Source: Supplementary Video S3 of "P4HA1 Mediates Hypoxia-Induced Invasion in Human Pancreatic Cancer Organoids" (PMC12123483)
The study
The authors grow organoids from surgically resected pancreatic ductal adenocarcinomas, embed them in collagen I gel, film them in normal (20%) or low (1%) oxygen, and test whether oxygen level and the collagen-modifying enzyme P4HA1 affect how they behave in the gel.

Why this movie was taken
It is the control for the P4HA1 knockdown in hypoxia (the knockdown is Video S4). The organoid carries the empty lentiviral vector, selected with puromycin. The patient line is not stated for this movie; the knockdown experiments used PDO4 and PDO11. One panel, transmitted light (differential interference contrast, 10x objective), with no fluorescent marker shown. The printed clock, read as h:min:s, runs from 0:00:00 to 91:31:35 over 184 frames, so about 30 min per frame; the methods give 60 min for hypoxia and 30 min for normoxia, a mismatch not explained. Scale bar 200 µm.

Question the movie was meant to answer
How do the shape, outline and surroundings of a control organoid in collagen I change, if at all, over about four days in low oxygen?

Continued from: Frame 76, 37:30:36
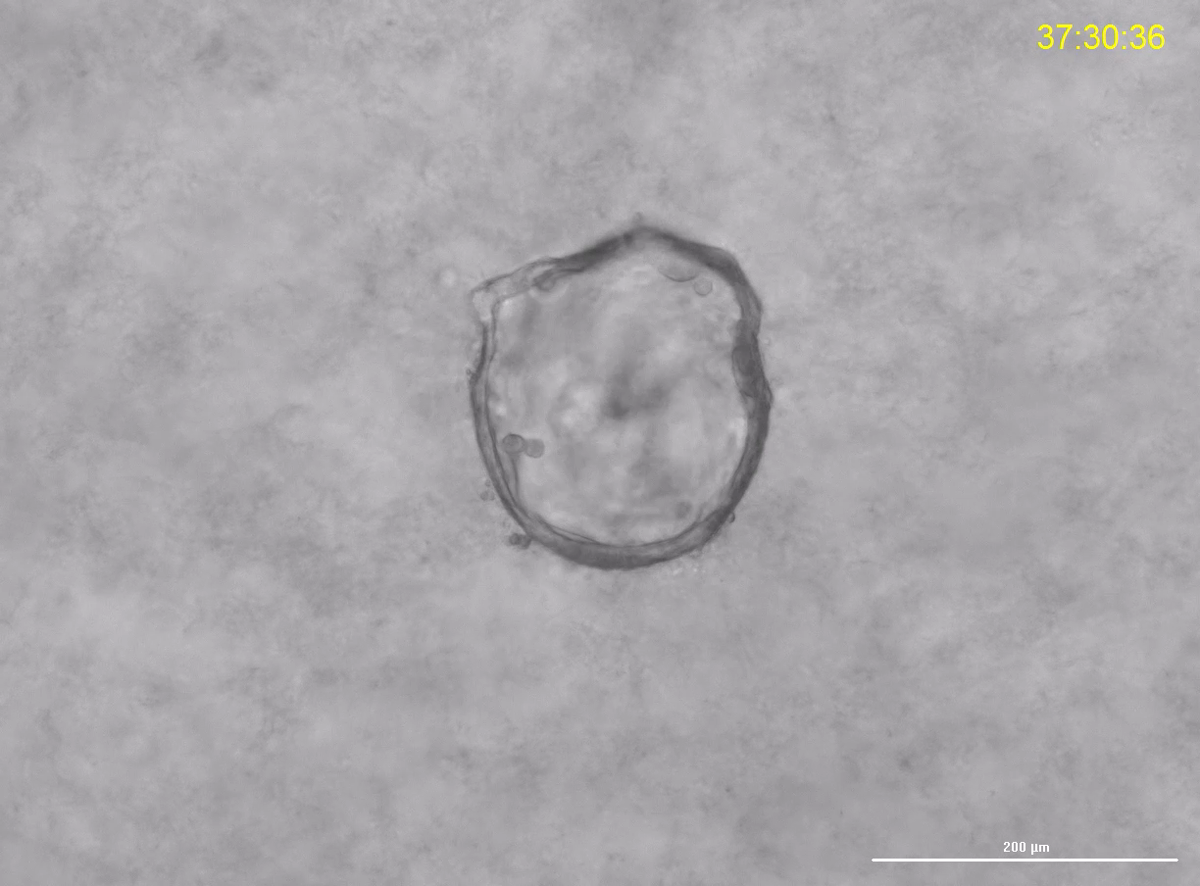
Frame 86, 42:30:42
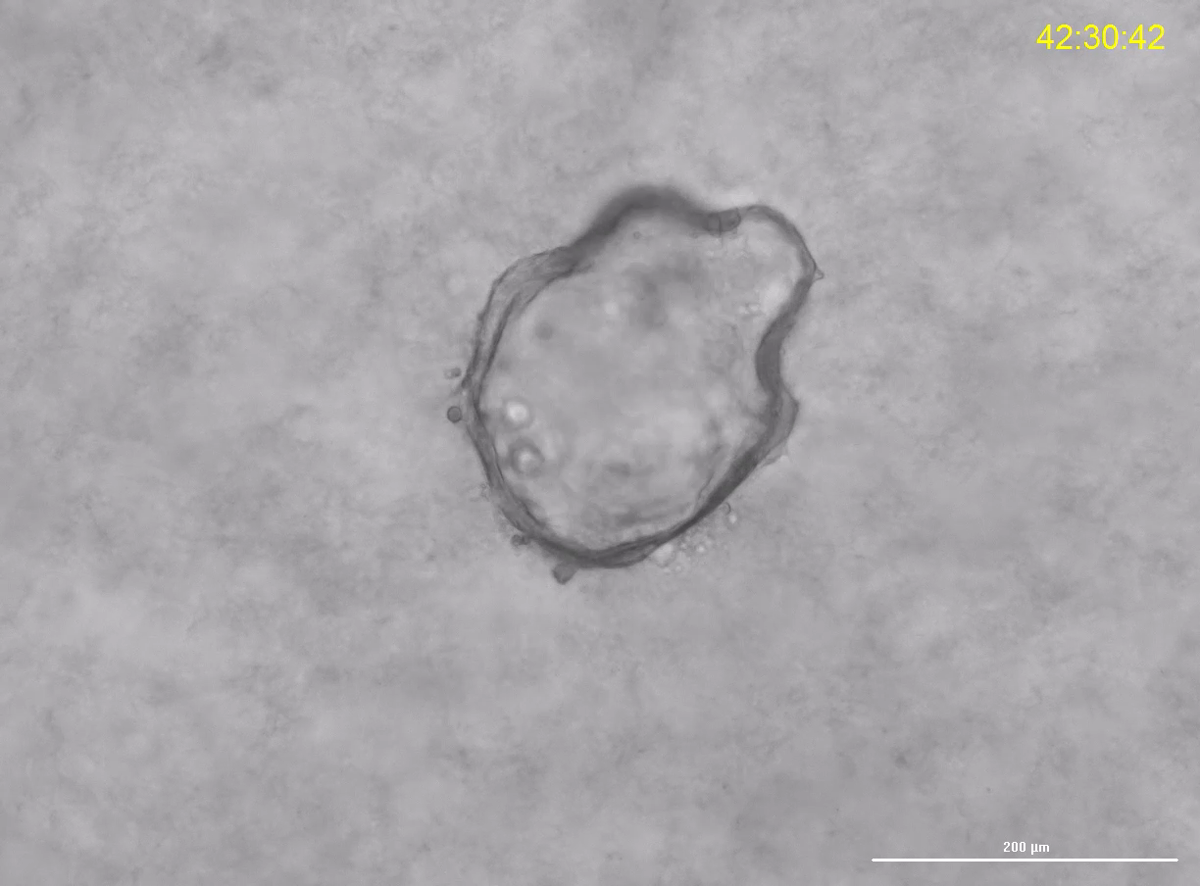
The cyst has changed from a rounded sac into a budded one: its wall now pushes hollow lobes into the collagen instead of only brief spikes. The peaked end swells into a dome by 38:30 and keeps it. At 40:00 the neighbouring shoulder forms a sharp corner with a faint spike. Within an hour this corner becomes a bulge reaching about 35 µm further out, and by 42:30 it is a rounded lobe open to the main lumen.

The lobe's wall is thin, while the wall indented at its neck is thick. Luminal pressure may be bulging a compliant stretch between contracted or crowded cells. Because the spike came first, cells gripping collagen may also have pulled the wall out. The gel meanwhile comes in faster, by another 3–4 µm in five hours, so expansion and inward pull on the matrix go on together.

The pale lobe seen earlier rounds back into the wall by 40:00, so it was also transient. A cone on the same flank is gone at 40:00, and a rounded body about 11 µm across now lies just outside the wall there; it is probably a shed fragment or cell. The wall re-forms a cone that touches it at 41:30. The bud's tip bears a short point. The budding itself is collective outward deformation of an unbroken epithelium, with no cell seen migrating away and no fibre alignment resolved.

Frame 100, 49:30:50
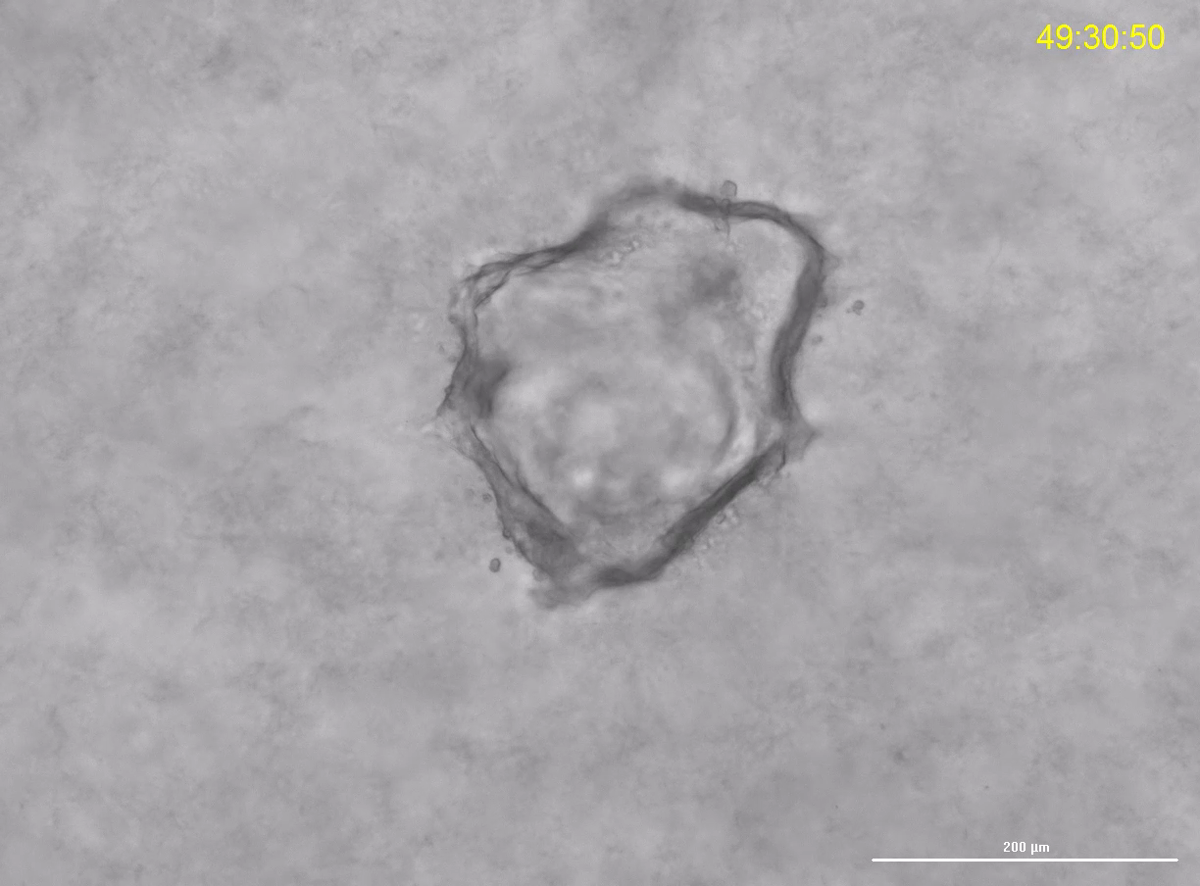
The epithelium has changed from a budded sac into an angular cyst, anchored or pushing at several corners at once. The neck fills out between 45:00 and 48:30, so the bud opens into the main chamber; I read it as the start of budding, but its shape did not last. Luminal pressure could have everted the neck, or its contracted cells relaxed.

The corner beside the old neck sharpens to a spike by 45:00, then blunts and re-forms. The bud's edge spikes at 46:00 and again at a neighbouring point at 48:30. By 49:30 the opposite flank carries fine points, and a ragged lobe extends from the end that barely moved before. Straight or concave wall between such corners suggests cells pulling on collagen against a contractile epithelium, since pressure alone would round the cyst. The gel agrees: its texture moves in by another 3–4 µm, to about 14 µm in all.

A stretch of wall fades at 48:00–48:30, but the lumen does not collapse and the outline is traceable again an hour later, favouring thinning or defocus over rupture. The rounded body outside the flank shrinks to a dark, crumpled remnant by 43:30, so it was probably dying. Darker wall and an inner arc suggest new folding. No invasive strand detaches.

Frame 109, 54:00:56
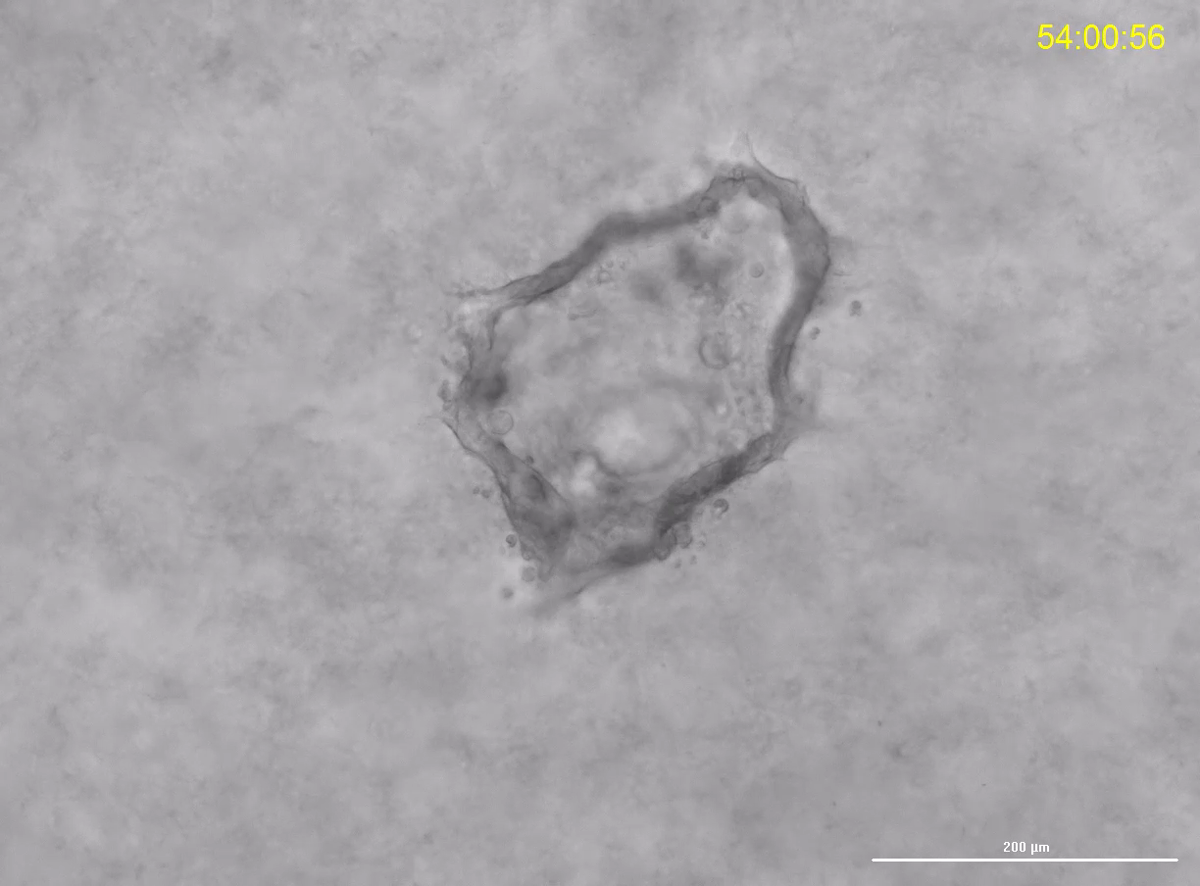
The epithelium is drawing in between its anchored corners while those corners keep probing the collagen. The flank between the bud and the opposite shoulder moves inward by up to about 25 µm, its wall looks thicker, and the outline loses roughly 5% of its area. Overall reach hardly changes, so net filling has paused. Actomyosin contraction, slow fluid loss or both could do this, with integrin grip holding the corners out; tilt could contribute. The gel texture moves in by another 2 µm, so the epithelium contracts without letting go of the matrix.

Protrusions still turn over within hours. The bud grows pale points along its tip from 51:00, and some remain. The corner beside the old neck draws out into a cone with a fine forked thread, about 60 µm long at 51:30. Half an hour later only a short forked tip remains, beside a grey rod that is either a severed piece or a second process out of focus. The corner is a sharp cone again by 53:00, then blunts. The opposite shoulder sharpens, then looks frayed, its wall hard to trace by 54:00. The ragged lobe withdraws by 52:30; a thin streak extends from that end at 54:00.

Rounded bodies, one about 20 µm across, become clearer on the luminal side, and more cling basally, probably shed, dying or dividing cells. No strand clearly invades.

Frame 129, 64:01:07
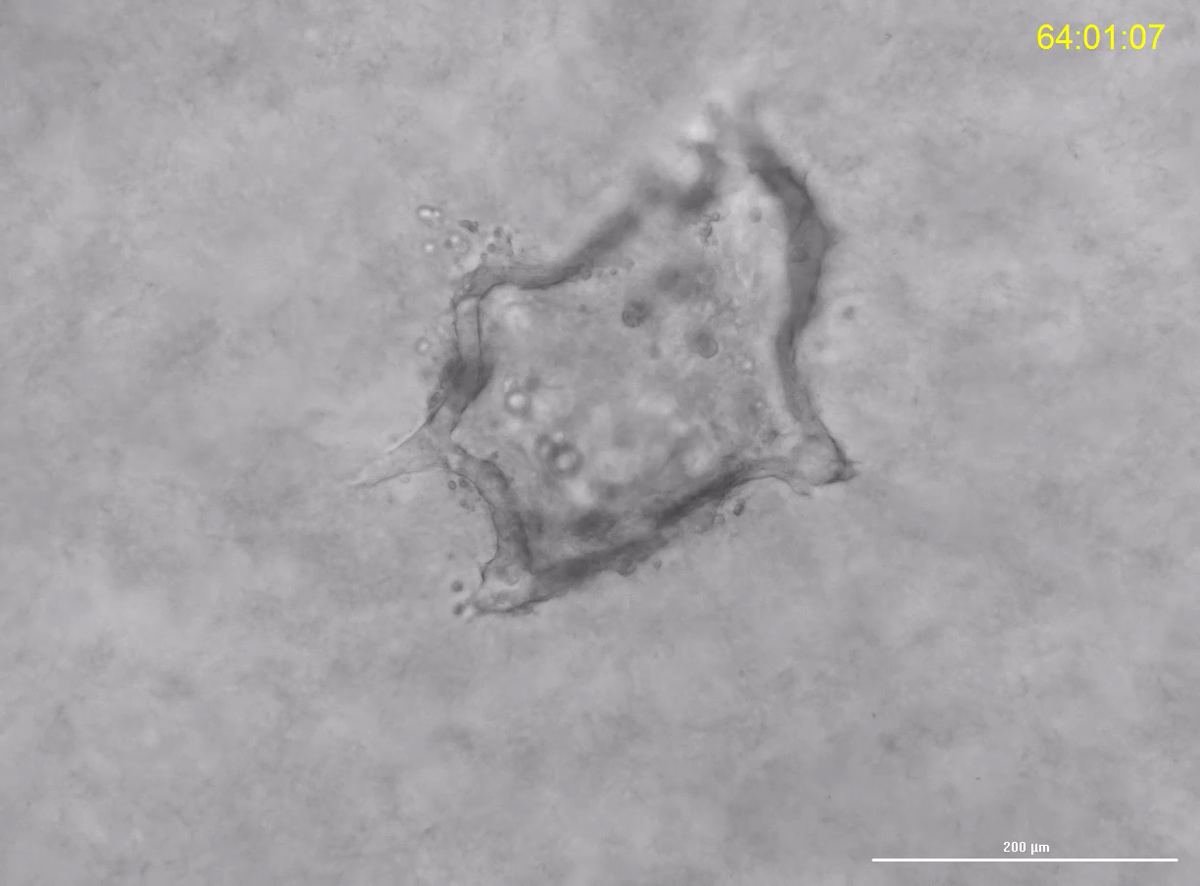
The epithelium is turning its probing corners into larger outgrowths and becoming star-shaped. The corner beside the old neck sharpens by 57:30, frays, then broadens into a pale, pointed lobe about 45 µm beyond its starting position by 64:00. Below the frayed shoulder, a corner gains several spikes by 62:30 and then a forked, tapering process about 60 µm long. Between these corners, the wall is straight or concave, which fits integrin-anchored cells pulling on collagen against actomyosin contraction. The gel supports this: its texture has come in another 5 µm, to about 21 µm since the early hours. The outline also gains about a fifth in area, so the epithelium expands against a matrix it draws in, and lasting contraction of the whole cyst is not the story.

The frayed shoulder takes the opposite path: its process of 59:00 becomes branched strands by 60:30, then beads, leaving small rounded bodies in the gel beside a smoother wall. These are probably blebs or dying fragments, perhaps pinched from the process, rather than invading cells. Granular rounded bodies in the lumen may also be shed, dying cells.

The bud extends out of focus, so its tip could be open; the lumen does not collapse. The long processes stay attached to the wall: early invasion at most.

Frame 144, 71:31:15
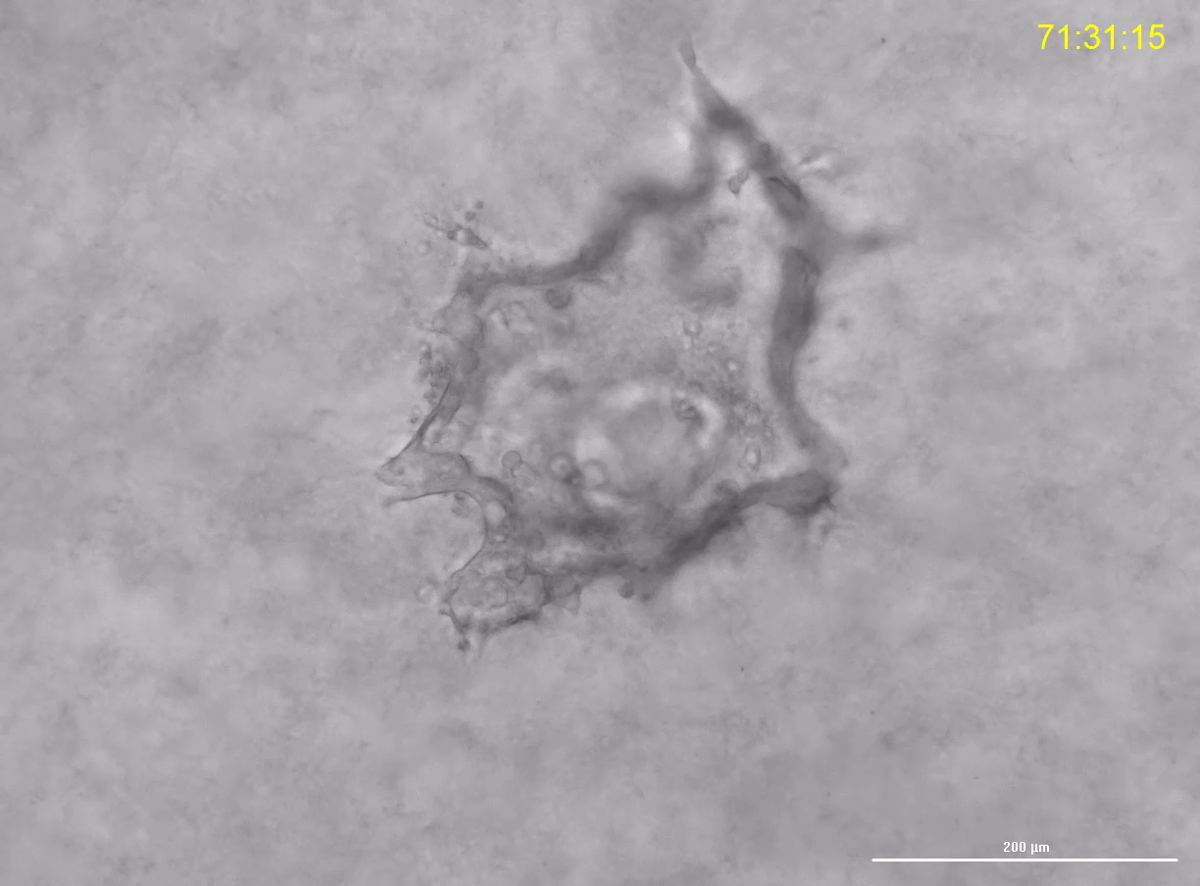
The epithelium is shifting its outward push to the bud while its margins elsewhere keep turning over. The bud's tip carries a spike by 68:00, then narrows into a tapering process about 50 µm long. Its outer flank begins a second process around 69:00 that reaches roughly 45 µm by 71:30. Both taper smoothly into the wall, as expected if cells grip collagen and pull the epithelium after them. The bud's walls now converge at the tip, weakening my idea that it was open.

The forked process withdraws by 65:00; a broader, two-pointed lobe later occupies its site. The neighbouring end widens into a lobe of rounded cells, and the wall between them is a thin concave arc, supporting tension between anchored corners. The corner beside the old neck blunts.

A ring about 80 µm across appears in the lumen by 66:30 and persists, probably wall bulging or folding above or below focus. The outline gains about another tenth in area, and the gel moves in a further 3–4 µm. It does not spring back as single processes withdraw, so other cells keep the load or the collagen has been permanently rearranged. The shoulder still sheds small bodies; no cell clearly invades alone.

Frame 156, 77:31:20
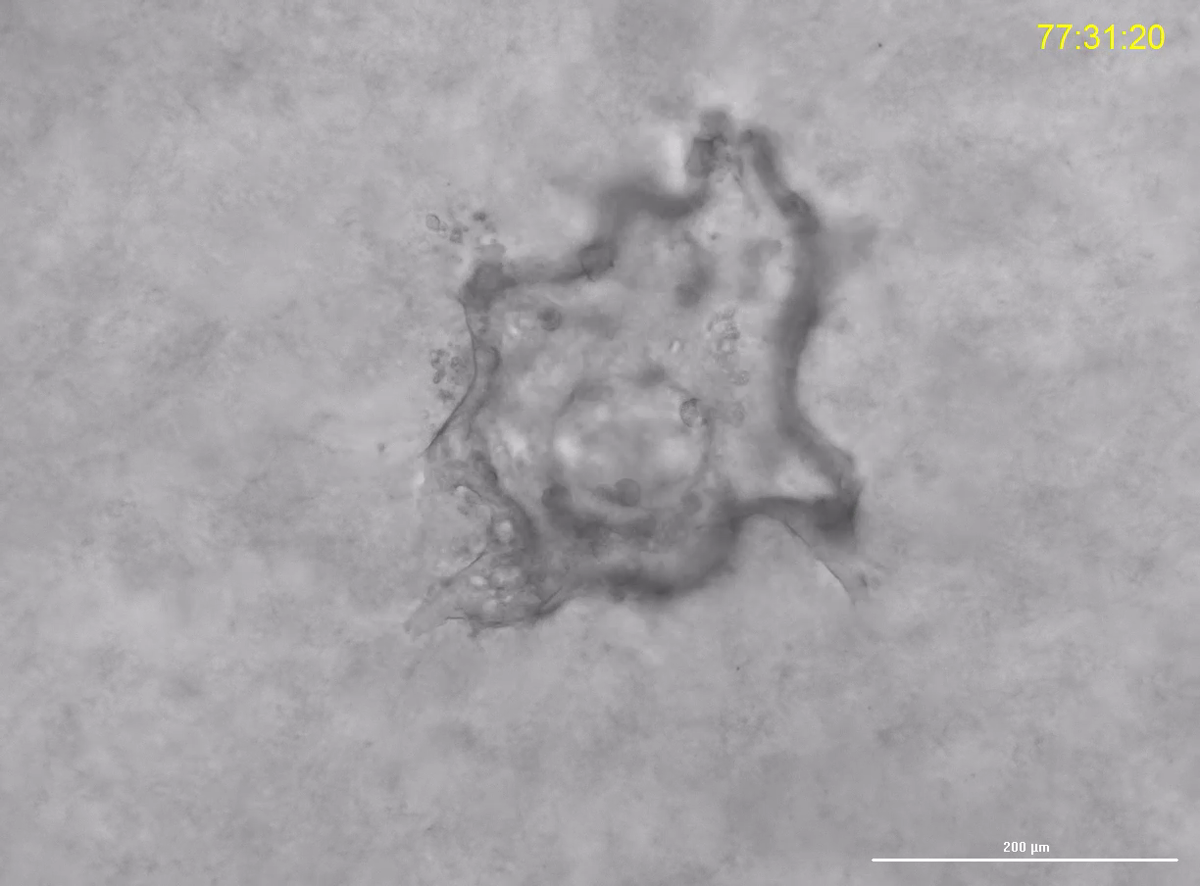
The epithelium withdraws its leading outgrowth and starts another: even at this size, its grip on collagen is still temporary. The bud's process thins and lengthens to about 55–60 µm by 74:30. An hour later only a faint strand remains beyond a rounded tip, and by 77:30 the bud ends in blunt, knobbly cells. Adhesion or the process itself probably failed under tension, though the strand could have left focus.

The corner beside the old neck forks at 73:30–74:30 and blunts by 76:30. It then gains a pale extension reaching about 50 µm, edged by a fine concave line, as a thin spreading cell sheet under tension would be. The two-pointed lobe loses its sharp form, while the neighbouring end lobe sends out a pale point.

The ring becomes rounder, about 100 µm across, as the wall beside it bulges outward, favouring a domed lobe partly out of focus. The shoulder's shed bodies stay put, supporting debris rather than migrating cells.

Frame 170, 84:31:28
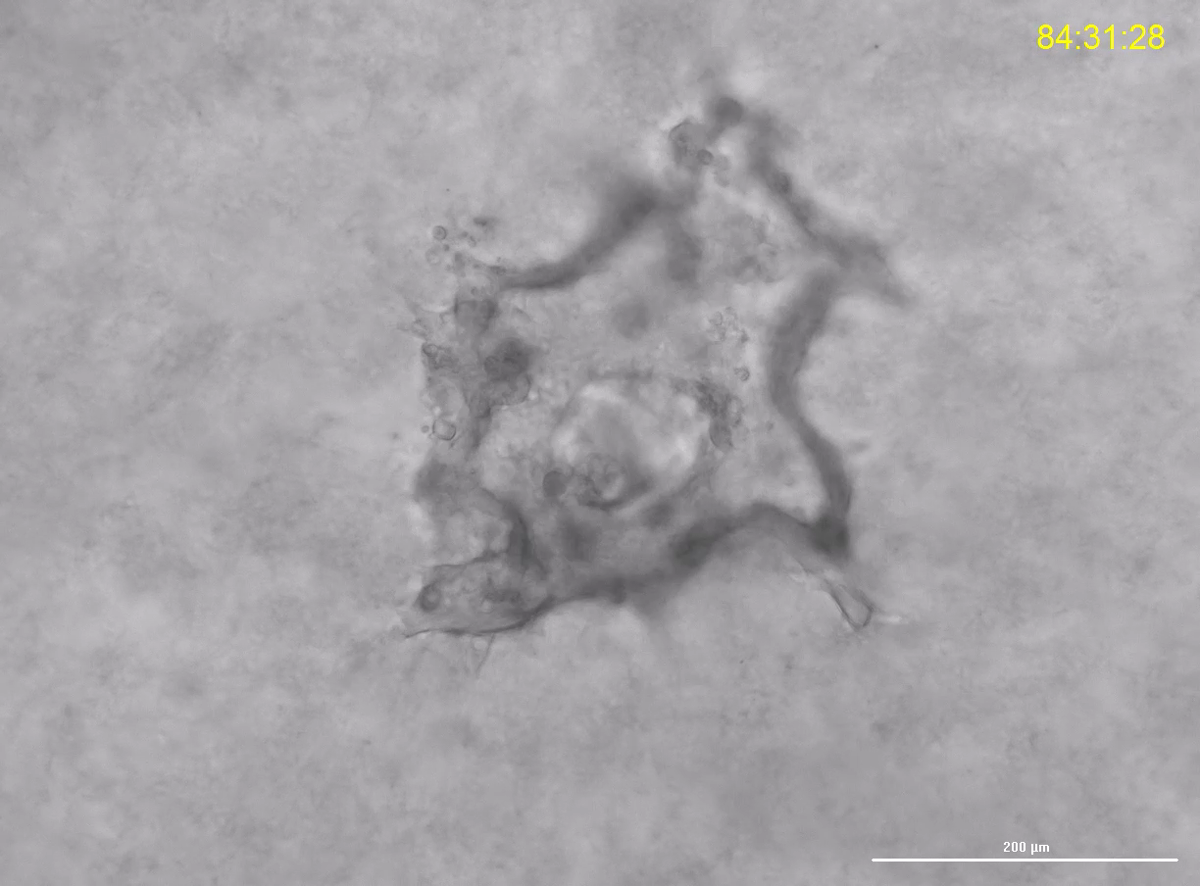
The epithelium is holding some outgrowths for longer while one stretch of its wall falls into disorder. The spreading sheet at the corner beside the old neck narrows into a process about 70 µm long by 80:00. It stays out through 84:30, its tip splaying and then forming a narrow V. The bud's outer flank re-extends a process of about 60 µm by 82:00, and its base has become a broad cone by 84:30. Integrin grip probably lasts longer here than I suggested, with wall pulled in behind it.

Between the shoulder and the old two-pointed lobe, the thin wall becomes discontinuous by 81:00, its margin curls, and rounded, granular cells occupy the site by 84:30. Tension may have torn it, or cells may be rounding and dying; folding out of focus is also possible. The lumen stays open, but anchored corners could prop it, so that no longer proves a seal.

A single rounded body at the ring's rim gives way to a granular clump, probably shed or dying cells. No cell clearly invades alone.

